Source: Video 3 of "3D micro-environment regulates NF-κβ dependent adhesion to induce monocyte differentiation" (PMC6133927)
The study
The authors use human monocytic THP-1 cells, with other monocyte/macrophage cells, to ask how chemical inducers, adhesion and the physical surroundings of a cell relate to monocyte differentiation.

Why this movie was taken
It belongs to a set of time-lapses of THP-1 cells on glass: control at 0 h, control at 1 h, and this one, about 1 h after seeding and addition of PMA, a chemical inducer of differentiation. Imaging is label-free reflection interference microscopy (60x water objective, extra 1.5x magnification). Grey level reports the distance between the plasma membrane and the glass: dark regions are where the membrane is close to the glass. Single panel with two cells; the printed label reads "PMA 1hrs, THP-1 cell". The area around the cells is uniform grey, apparently masked (not stated). Frame interval, total duration and scale are not given; there is no clock or scale bar.

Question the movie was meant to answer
How does close contact between membrane and glass change over time in PMA-treated THP-1 cells, and how long do individual dark spots last?

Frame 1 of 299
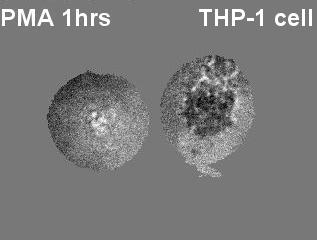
THP-1 cells are monocyte-like leukaemia cells that normally grow in suspension, and this experiment asks how they begin to hold a surface. A monocyte's membrane is kept off the glass by its sugar coat and its own thermal and actin-driven undulations; firm attachment needs local close approach, where integrins can bind and connect to actin. PMA mimics diacylglycerol and activates protein kinase C. In other THP-1 work, PMA-driven attachment to culture plates needs protein kinase C and falls when integrins are blocked (PMC3405105). Immediate-early genes respond within about 1 h, but macrophage genes build up over days (PMC7347797), so contact seen now probably precedes full differentiation. Interference contrast reports only the membrane–glass gap, so integrins and actin are inferred here.

At about 1 h, the two cells are in different states. One has a broad, mottled patch of close contact beneath its centre, plus a smaller patch at one edge; the brighter ridge between them is probably membrane arched off the glass. Its surrounding membrane appears mostly higher, and a short process extends from the side opposite the small patch, perhaps a protrusion or a retraction tail. Its neighbour remains round, with a raised central spot and no compact contact patch; its gradual shading to one side could be a tilted underside or uneven illumination. Adhesion therefore seems unsynchronised between cells. One frame cannot distinguish lasting adhesions from passing membrane dips.

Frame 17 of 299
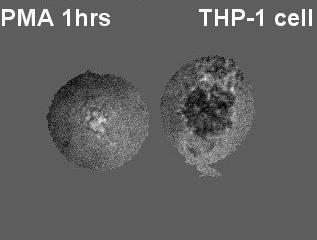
The more adherent cell is holding its central contact zone while the membrane inside it keeps shifting. The broad patch stays in the same place with roughly the same outline, but its mottling has rearranged over these 16 frames. This favours a lasting adhesion zone over a passing dip of the whole membrane. Individual close contacts within it seem shorter-lived, probably as the membrane undulates and integrin bonds form and break, although camera noise adds most of the finest flicker. Enough bonds at any moment could keep the zone down while each site turns over. The grey level of the whole image also varies, so a darker patch here need not mean tighter contact.

The edge patch and the arched membrane beside it reshape more, which may mean weaker anchorage there. Near the process base, the small contact is joined to a faint second one by a thin curved band, so the membrane there is probably settling along an arc. The cell outline, process included, is fixed by the image masking, so extension or retraction cannot be judged.

The neighbour's raised centre fluctuates without forming a broad contact. A small round dark spot near its margin is present throughout; it could be a held contact or something fixed such as debris.

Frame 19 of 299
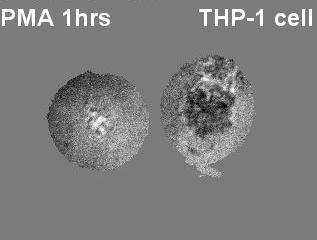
The adherent cell shows no clear change in its hold on the glass over these two frames. The central zone keeps its outline and its relief changes little; the ridge between the central and edge patches stays up without spreading, and the opposite margin of the zone does not move. The lightening of the whole image includes the masked surround, so it is not evidence of detachment.

The edge patch changes most, with a small raised spot appearing near the cell margin and further breaking up the close contact there. This fits weaker anchorage, perhaps because few bonds resist membrane tension or cortical pushing, but it spans only two frames and could reverse.

The curved band near the process base remains as a faint continuous arc. Its survival through the finer flicker favours a real close approach of the membrane. In the neighbour, the raised centre rearranges in place, and its marginal dark spot stays unchanged.

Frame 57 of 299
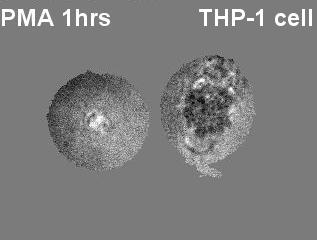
The adherent cell keeps its central contact zone while the membrane near the process base reorganises. The faint curved band there deepens and lengthens into a clear arc around a lighter area, staying continuous throughout, and a raised spot grows beside one end in the later part of the interval. Because it persists for tens of frames, the arc is not flicker. Membrane may be settling around a shallow dome, perhaps as cortical actin reshapes it, but an interference fringe from a curved underside could look similar.

The ridge between the central and edge patches has come partly down and broken into separate raised spots, and the adjoining rim of the central zone lies a little closer to the glass. That is partial settling, with no sign of peeling. Inside the zone the mottling keeps turning over, and the edge patch reshapes at least as much.

The neighbour's raised centre has become more compact, with a darker rim along one flank, yet no broad contact forms. Its marginal dark spot stays at the same strength and site.

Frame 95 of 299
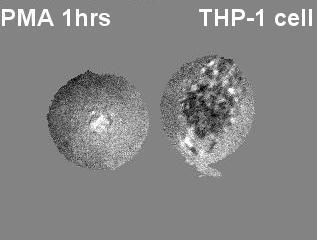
The adherent cell keeps its central contact zone, but the curved contact near the process base is breaking up. The band first holds as an arc, then its middle lightens and becomes a raised spot, leaving two separate close contacts on either side. Membrane between them has probably risen while the ends stay held, perhaps by clustered integrin bonds. Both ends have kept the same depth for tens of frames, which makes local attachment more plausible, but a changing underside could also split an interference fringe. The raised spot beside one contact enlarges.

The central zone also reaches further toward the edge patch: close membrane grows from about a fifth to nearly three tenths of the area between them, as the ridge breaks into scattered raised spots. Bonds may be spreading there from neighbouring contacts, while slack gathers in the remaining spots. The half of the zone nearer the process stays more uniformly close to the glass.

The neighbour's raised centre changes shape in place and still gains no broad contact.

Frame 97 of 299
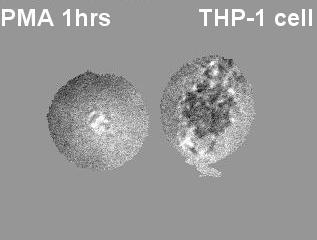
The adherent cell shows no lasting change in its hold on the glass over these two frames. The whole image brightens, masked surround included, so the paler central zone does not indicate that the membrane has lifted. The zone keeps its outline, and the two close contacts left from the broken band near the process base stay at their sites, as do the raised spot beside one of them and the newer raised spot between them. They still outlast the surrounding flicker, which fits local anchorage, though integrin bonds are not visible here.

Fine relief shifts about as much inside the zone as in the edge patch and along their boundary, so being held as a whole does not stop the zone's membrane from undulating between its bonds. In the neighbour, the raised centre shifts its shape slightly in place, probably as a loosely held underside ripples, and still no broad contact forms.

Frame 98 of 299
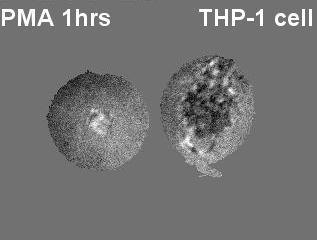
The adherent cell's hold on the glass is unchanged over this single frame. The whole image darkens, masked surround included, so the darker central zone does not mean that the membrane has moved closer. The zone keeps its outline, and the two close contacts near the process base and the raised spots beside and between them stay in place.

Membrane in the edge patch and inside the zone shifts by similar small amounts, little above camera noise. The neighbour's centre changes more: its raised membrane brightens into a compact, curved patch at the same site, probably because an underside held by few bonds is free to ripple. It leads to no broad contact.

Fine relief thus changes slightly within a frame while larger contacts last for many, probably because clustered bonds hold a region down as the membrane between them undulates. Without a known frame interval, these lifetimes cannot be given in seconds.

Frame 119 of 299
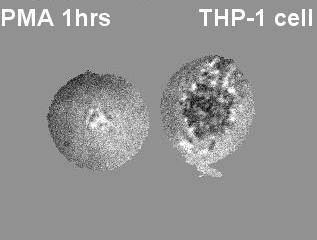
The adherent cell is moving one of its small contacts near the process base while the central zone holds. The streak on one side stays distinct and equally dark throughout, favouring a stable local attachment. Its partner on the process side of the raised spot shrinks and is lost, while a new close contact appears on the opposite side of that spot, toward the zone. The raised spot between the two contacts widens before weakening. Old bonds have probably failed as the membrane tilted and new ones formed across the raised spot, although a shifting interference fringe on a curved underside could do the same.

At the zone's border, raised spots become more numerous on the side toward the neighbour and in the link to the edge patch, which is more broken. Bonds probably hold the interior while slack or actin-pushed membrane buckles around it; the interior itself stays as uniformly close as before, so this is not detachment.

In the neighbour, the raised centre rearranges without broad contact, and the marginal dark spot is unchanged.

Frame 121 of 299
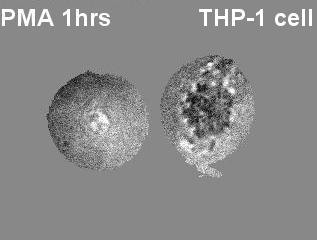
The adherent cell keeps its central contact zone, and the lifting around its border neither spreads nor settles. Raised spots line both long sides of the zone much as before. This fits local buckling around a held interior better than progressive peeling. Near the edge patch, raised spots still shift and shrink, and a close contact at that end of the zone looks more compact; two frames cannot show whether it is strengthening.

Near the process base, the streak persists. The newer contact on the zone side of the raised spot is also present as a small dark point, so it has outlasted its first few frames.

In the neighbour, the raised centre begins to hollow out: a darker point deepens inside it, leaving a roughly ring-shaped cluster. A loosely held underside may be dipping there, or its curvature may have shifted the interference fringe. Its marginal dark spot persists, and no broader contact forms.

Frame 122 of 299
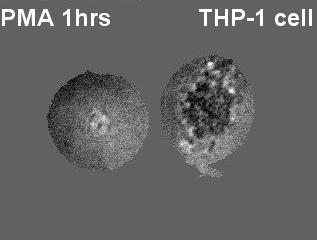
The adherent cell keeps the same hold on the glass over this single frame. The whole image darkens, masked surround included, so the darker central zone is not evidence of tighter contact. The zone keeps its outline, and near the process base both the streak and the small contact on the zone side of the raised spot remain at the same depth, which fits local anchorage.

Around the edge patch, raised membrane gathers into fewer, sharper spots: two stay bright despite the overall darkening, while the raised strip between them and the zone weakens. Membrane there is probably redistributing its slack between bonded points, though one frame of such change is within the flicker seen earlier.

In the neighbour, the ring-shaped raised centre still surrounds a darker point. This could be a dip toward the glass or an interference effect of a curved underside, so it does not yet count as a new contact. Its marginal dark spot persists.

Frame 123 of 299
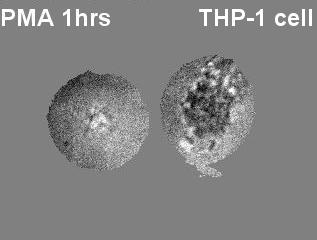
The adherent cell keeps its hold on the glass while the membrane around the edge patch redistributes again. The whole image brightens, masked surround included, so the paler central zone does not show lifting; its outline is unchanged. The gathering of raised membrane into fewer spots did not last: one of the two bright spots shrinks, smaller ones appear beside it, and an elongated raised patch sharpens near the other. Slack membrane is probably shifting between bonded points, with no net gain or loss of contact. A small raised spot on the zone's rim facing the neighbour also becomes clearer, within earlier border flicker.

Near the process base, the streak and the small contact on the zone side of the raised spot both stay, which again fits local anchorage.

In the neighbour, the raised cluster looks more irregular, but the membrane around its darker point stays higher than the point itself, so the hollow survives the rippling. Whether it is a dip or a fringe remains open. Its marginal dark spot persists.

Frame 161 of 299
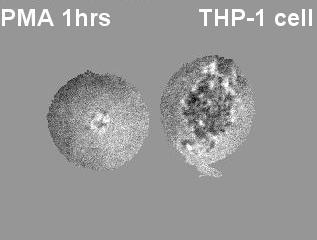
The adherent cell keeps its central contact zone, but in the last third of the interval the membrane inside it becomes more uneven. Small raised spots now interrupt the interior as well as the rim, including a distinct one toward the process, and the raised share of the zone grows from about 3% to 7%. The whole image brightens, so only this relative unevenness, not the paler grey, suggests local lifting. Bonds are probably releasing or regrouping at scattered sites while the rest hold the zone down. Beside the edge patch, small close contacts ringed by raised membrane appear for a while, then give way to a broader raised patch.

Near the process base the streak persists. A third close contact appears between it and its partner, nearer the process, then fades. The partner on the zone side of the raised spot lengthens and curves around it toward the cell margin as that spot shrinks, so this newer attachment is strengthening.

The neighbour's raised centre holds a ring around a deepening dark hollow for most of the interval. Its duration rules out mere flicker, although a dip and an interference fringe remain indistinguishable. Its marginal dark spot is unchanged.

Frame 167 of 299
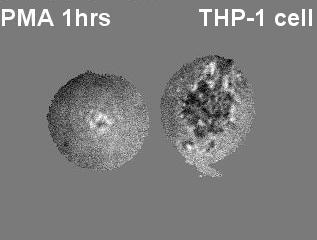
The adherent cell keeps its central zone down, but the small lifts inside it persist. The distinct raised spot toward the process stays up relative to adjoining membrane, and the raised share of the zone remains about 7–8%. The whole image darkens, which makes the interior look closer to the glass without evidence that it has settled. Bonds have probably not re-formed at these sites, so the zone is held around small unattached domes. Beside the edge patch, raised membrane narrows into elongated strips late in the interval, while the patch stays close to the glass.

Near the process base, the streak and its partner both persist, with the partner still curving around the raised spot. Their shape barely changes over these frames, which fits local anchorage.

The neighbour's raised ring stays open around its dark hollow without broader contact, and its marginal dark spot does not change.

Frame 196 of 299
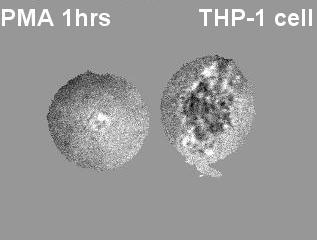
The adherent cell is losing its most stable small contact near the process base, while the central zone keeps its hold. The streak persists at first, then breaks into small dark points a little after the middle of the interval, and a raised spot appears on its process side and brightens. On the partner's side, the old raised spot sinks away and another forms toward the cell margin, broadening into a patch that curves around a small remaining contact. Because these spots were already bright before the final image-wide brightening, this is probably real local lifting. Bonds may be failing where tension or actin-driven bending concentrates, though a shifting fringe remains possible. The streak was therefore long-lived but not permanent.

Inside the zone, raised spots become slightly more common, about a tenth of its area by the end, so its grip is also loosening in places. Beside the edge patch, raised strips regroup into a broader patch, within earlier variation.

In the neighbour, the dark hollow inside the raised ring becomes shallower late but stays visible. No broader contact forms, and the marginal dark spot is unchanged.

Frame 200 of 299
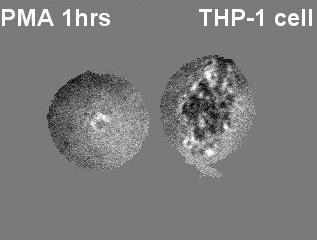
The adherent cell keeps its central contact zone, and contact near the process base is still lost on one side. The raised patch on the partner's side thins to an open ring around the small remaining contact, so some membrane has settled there. A diffuse darker area lies where the streak broke up, but the streak has not re-formed. The raised spot on the process side becomes brighter despite the whole image darkening, so lifting continues there, perhaps driven by cortical actin or membrane tension.

Inside the zone, a raised spot between the lobes nearest the process sharpens over the last few frames, and another brightens late on the far rim. Because both stand out despite the darkening, bonds are probably still releasing locally within a held zone. Raised membrane beside the edge patch narrows, within earlier variation.

In the neighbour, the raised centre keeps its ring around a dark hollow without broader contact, and the marginal dark spot is unchanged.

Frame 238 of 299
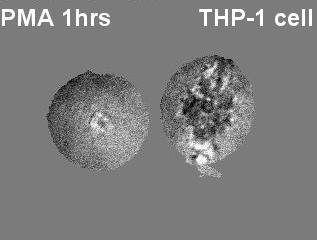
The adherent cell is remodelling its underside near the process base faster than anywhere else, while most of the central zone stays down. The raised spot on the process side first brightens, then gives way about a third of the way through to small dark points. A broad raised patch then forms between this site and the zone and lasts to the end. Just beside the process, a second raised patch flares up about midway, turns dark from its middle outward, then shows a new raised spot between two compact dark ones, all within about 15 frames. Such an ordered bright–dark–bright sequence is what interference gives when a steep membrane moves continuously through successive fringes. A dome or bleb may therefore be rising there, pushed by pressure or cortical actin, rather than bonds forming and breaking; the two dark spots need not be contacts.

Inside the zone, raised spots spread over nearly a fifth of its area midway, then about half of this settles, so lifting there is partly reversible. Raised strips beside the edge patch persist, though close membrane continues to gain ground between them.

The neighbour's raised centre keeps its ring around a dark hollow, deeper and shallower by turns, without broader contact.

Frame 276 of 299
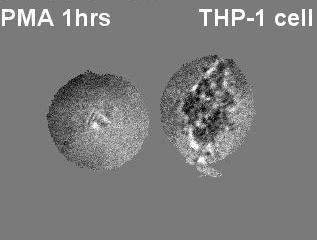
The adherent cell joins a lobe of close contact to its central zone, adding to a slow extension toward the edge patch. A compact contact at that end is first walled off by a thin raised ridge. The ridge then breaks into spots, the contact merges with the zone, and close membrane fills much of the area where raised strips had cut in. This shows against adjoining membrane, so it is not image brightness. Bonds may be spreading from neighbouring contacts, with displaced slack gathering into the single straight ridge now bounding the side toward the neighbour. At the same time the original zone loosens: raised spots cover nearly a fifth of it by the end. The cell is probably redistributing its contact more than simply adding to it.

Near the process base, the broad raised patch narrows to an arc along the zone, then breaks up, so this lift was reversible. The raised spot beside the process stays bright throughout. The earlier dark spots fade, and another appears nearby for a while before weakening.

The neighbour's raised centre keeps its dark hollow, its ring breaking toward streaks at the end, without broader contact.

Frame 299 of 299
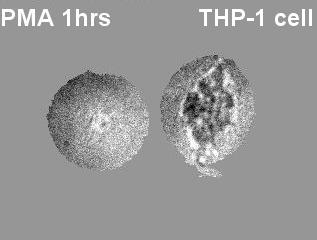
The adherent cell keeps the contact it gained toward the edge patch, so that extension was more than a flicker. Raised membrane from the neighbour's side briefly cuts between the zone's lobes, then shrinks to an isolated spot, and the interior settles a little, though it remains perforated by raised spots. Late on, raised membrane forms more continuous lines along both long borders, leaving a narrower, longer zone. Bonds are probably holding the interior while displaced slack collects at its edge; the final paling is image-wide and does not show release.

Near the process base, the dark point fades and an irregular raised loop forms beside the zone, while the raised spot next to the process persists and dims late. Membrane there remains labile.

The neighbour's raised centre keeps a ring around its hollow, which becomes shallower in the last frames, without broader contact. Its marginal dark spot has not changed.

Across the movie, one cell maintains a broad adhesion zone through changing local contacts, while the other never establishes one. Two cells cannot show what PMA contributes, and contact lifetimes cannot be given in seconds.

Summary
Adhesion starts when a monocyte's fluctuating membrane comes close enough to glass for receptors, probably integrins, to bind and couple to actin. In other THP-1 work, PMA-driven attachment needs protein kinase C and falls when integrins are blocked (PMC3405105); neither step is visible here.

The two cells behave differently. One already has a broad central contact zone at frame 1 and keeps it to frame 299, while close and raised sites inside it keep rearranging. Up to about frame 150 raised spots cover only a few per cent of the zone; they then spread to about 10% by frame 196 and 10–20% afterwards. Over the same movie close contact extends toward the edge patch, from about a fifth of that area at frame 57 to two fifths by frame 276, and the gain is kept. Near the process base, a small contact grows into a continuous band by about frame 17, which splits by frame 95; one remnant moves to the other side of a raised spot by frame 119, and the other lasts until about frame 185. From frame 216 a raised dome-like area moves rapidly beside the process. Bonds probably renew locally while enough remain to hold the zone. The neighbour never forms a broad contact; its raised centre hollows into a ring from about frame 121. Cell outlines are fixed by the masking, so spreading and movement of the process cannot be judged.

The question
The movie answers this partly. Close contact persists as a zone but turns over within it: compare frames 1, 95, 122, 196 and 299. Only about a tenth of the zone's changing relief is lost from one frame to the next; half is lost in about 10 frames, and traces remain after 40. Faster flicker of single dark spots is mostly camera noise. Some small contacts last much longer: the streak near the process base stays dark from about frame 30, first as an arm of the band, until about frame 185.

In the untreated THP-1 movies at 0 and 1 h, cells show a raised, mottled centre and no compact contact zone, and their relief loses half its pattern in about 3–5 frames. If the frame intervals match, contact in the PMA-treated adherent cell is broader and longer-lived. However, its treated neighbour has no such zone, and untreated RAW cells at 1 h can have one, so an effect of PMA is suggested but not established by one movie per condition. No lifetime in seconds can be given without the frame interval. Noise and image-wide brightness changes limit tracking of the smallest spots, and grey level alone does not give absolute distance.

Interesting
1. The central zone becomes more perforated as contact extends toward the edge patch (frames 150–299), and raised membrane gathers into lines along its borders (frames 276–299). The cell may be moving its adhesion, with displaced slack or trapped fluid collecting at the edge, or actin may push the membrane up. Confidence is good for the pattern, low for mechanism; steep membrane can also give bright fringes. Test: dual-wavelength RICM for height with TIRF of labelled integrin and actin, plus actin inhibitors.

2. Beside the process, one site goes bright, dark and bright again between about frames 216 and 234. A bleb or dome passing through successive fringe orders would do this without any bond forming. Confidence is moderate that the membrane moves far there, low for cause. Test: dual-wavelength RICM with a myosin inhibitor.

3. The neighbour's raised centre becomes a ring around a dark hollow and mostly stays so (frames 121–299). It could be a central dip, an early podosome-like structure, or an interference fringe. Confidence is good that it lasts, low for cause. Test: dual-wavelength RICM with labelled actin and vinculin. The small dark spot near this cell's margin never changes in place or strength, so it may be debris or a dust mark rather than a contact.

